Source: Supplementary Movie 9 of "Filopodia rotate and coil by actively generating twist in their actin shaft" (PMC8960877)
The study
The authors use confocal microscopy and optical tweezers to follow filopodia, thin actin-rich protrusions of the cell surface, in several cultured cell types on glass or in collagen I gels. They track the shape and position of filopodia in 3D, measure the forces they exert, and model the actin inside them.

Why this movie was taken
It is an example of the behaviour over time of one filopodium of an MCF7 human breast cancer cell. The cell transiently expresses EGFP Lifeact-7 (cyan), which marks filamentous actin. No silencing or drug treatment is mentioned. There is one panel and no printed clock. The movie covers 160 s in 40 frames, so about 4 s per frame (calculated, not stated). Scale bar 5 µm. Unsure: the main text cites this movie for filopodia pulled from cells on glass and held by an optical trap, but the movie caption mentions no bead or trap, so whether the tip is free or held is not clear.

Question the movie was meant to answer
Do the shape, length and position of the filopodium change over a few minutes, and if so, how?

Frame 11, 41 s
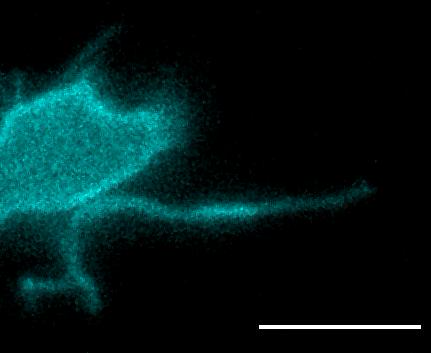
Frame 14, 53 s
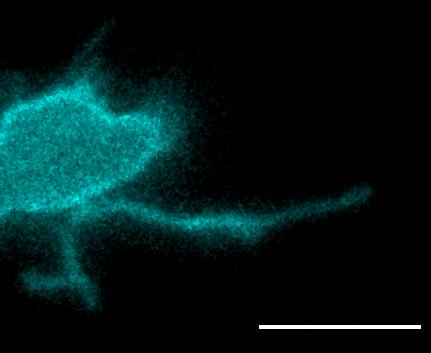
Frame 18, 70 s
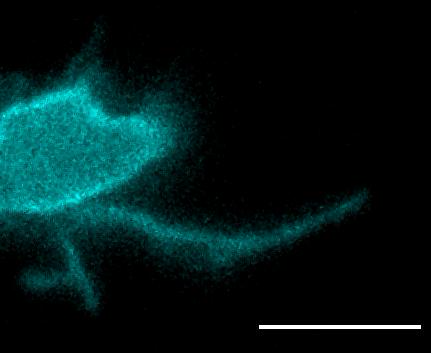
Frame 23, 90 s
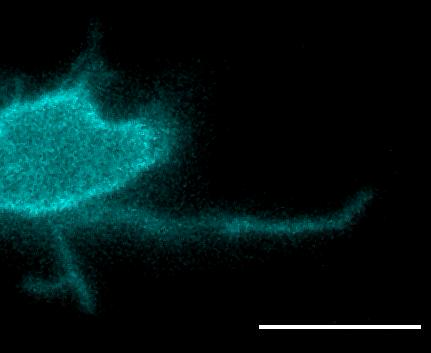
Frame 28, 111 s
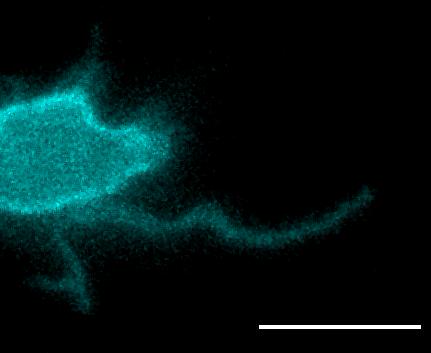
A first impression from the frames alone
The bend runs toward the tip and snaps, against the usual direction of actin flow. Seen: after slow bowing over about 40 s, the filopodium's sharpest bend moves about 3 µm tipward, mostly between 78 and 86 s. The mid-shaft springs back by about 0.8 µm, and an elbow is left near a tip that hardly moves. Known: retrograde flow carries the actin core rootward, so it should not carry a kink outward. Inference: the slow loading and fast release suggest stored elastic energy. This could be a twisted, coiled core turning about its axis, a snap-through between two bent shapes, or slip at a root or tip attachment. The curvature returns to mid-shaft soon after, so steady rotation of a rigid coil does not explain the whole episode.

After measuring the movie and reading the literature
A filopodium's bend moved outward once, without snapping
In one filopodium of one breast cancer cell, the main bend shifted once by about 2.5 µm toward a nearly fixed tip in about 20 seconds; partial turning of a curved filopodium about its long axis would explain it but is untested in 3D, and the movement back was not clearly faster than the movement out.

What is seen is one event in one filopodium of one MCF7 cell. What caused it is untested: the movie is flat, the frames are 4 s apart, and nothing marks the actin.

Between 66 and 86 s the main bend shifts from 3.8 to 1.3 µm from the tip, 1.5 µm of it in the last 8 s. The positions survive added noise and altered smoothing. The turning angle peaks mostly in sequence toward the tip. The tip moves by about 0.3 µm or less and cell drift is negligible.

The 'snap' does not hold. The mid-shaft swings out about 0.8 µm in 12 s and back about 0.74 µm in the next 12 s; the largest steps are 0.30 µm outward and 0.39 µm inward. Nor does the bend travel back: the distal elbow stays while a new bend forms at mid-shaft. A weaker bend had stood at the same distal place earlier.

The opposition to actin flow is only apparent. Flow moves actin; a bend is a shape. The root half widens and blurs as the shaft swings while the distal 3 µm stays sharp, and the paper's 3D traces of this filopodium extend about 2 µm in depth. A rigid curve turning by 107° about the root-tip axis fits the six episode frames to 0.032 µm, against 0.101 µm for a single swaying mode. In a simple model, a left-handed curve turning counterclockwise moves its projected elbow tipward.

Several measurements limit this. Any two-mode shape change fits equally well, the same fit gives spurious turning in nearly static frames, and over frames 11-26 rigid turning fits worse and its angle jumps. The best helix model misses the final sharp elbow. The implied 5°/s lies within the paper's bead-reported shaft rotation but is about ten times the mean tip rotation. A mid-shaft that swings back as one piece, leaving a stiff end tilted, remains a serious rival. I put turning at about even odds.

The authors present this filopodium as coiling in Fig. 7d,e and Supplementary Fig. 1, in panels that appear to start after this episode; Supplementary Fig. 16 shows a different-looking coil. Nearby work describes waves running down the base of growth-cone filopodia and helical spinning with retraction. Four other movies, mostly only viewed, gave no clear repeat. This is best filed as a single new case of known filopodial rotation and coiling. Fast z-stacks with marks on the actin would decide.

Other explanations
1. Mid-shaft swings back as one piece and changes shape while a stiff or attached distal 1.3 µm stays tilted, so the bend ends at an existing weak point: 0.3. For: columns at x 150-290 reach half-return within about 3 s, below one frame, and the most distal follow by 1-7 s; a bend stood there in frames 5-13; two-mode shape change fits as well as rotation, and the last frame is sharper than the rotating model. Against: intermediate windows peak in sequence; no adhesion visible. May coexist with turning. 
2. Elastic loading and snap-through: 0.1. For: the largest single step is inward (-0.39 µm). Against: the final outward run and the return take equal time; 4.1 s sampling and no force measurement. 
3. Stationary bend with focus or projection change only: 0.07. For: root half is blurred; plane or projection not stated. Against: the distal 3 µm stays narrow (0.44-0.52 µm) while its bend moves; a bow that only changes depth keeps its elbow near 3 µm. 
4. Actin core sliding tipward with the bend: 0.03. Untested, there are no marks on this filopodium. Against: tip fixed; the paper reports its beads on other filopodia moving rootward at 0.02-0.37 µm/s.

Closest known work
Nearest: PMC8960877 (opened; source): the same filopodium, with rotation and twist giving bends and coils. Left as new: following one bend along the shaft over frames 17-23, and its tipward direction, once. 
PMC9068697 (opened, passages): growth-cone filopodia kink, bend at the cofilin-to-fascin transition, and carry waves DOWN the base from a moving tip. Differs: neurons, opposite direction, moving tip. 
PMC5736583 (opened, passages): growth-cone filopodia retract and spin, left-helical motion with right-screw rotation, in 3D. Differs: no bend position in the passages read. 
PMC3605414 (not opened; abstract): theory of helical bundles in a membrane tube. 
The source cites its ref. 17 for small buckles rotating around the shaft; not found in the searches and not read, so it could hold the same observation.

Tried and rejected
First column trace lost the steep tip and falsely moved it by about 0.5 µm; replaced by a minimal-path trace, whose printed 'kmax' has the wrong sign and was not used. Lower-edge tracking of the blurred lobe depended on threshold; replaced by widths. The Movie 10 curvature map shows a tipward streak in frames 107-113, but the images show the distal tether out of focus there, so it was not counted. The Movie 11 tether stays nearly straight; Movie 8 was too crowded to trace. Rigid rotation as a full account of frames 11-26 was rejected.

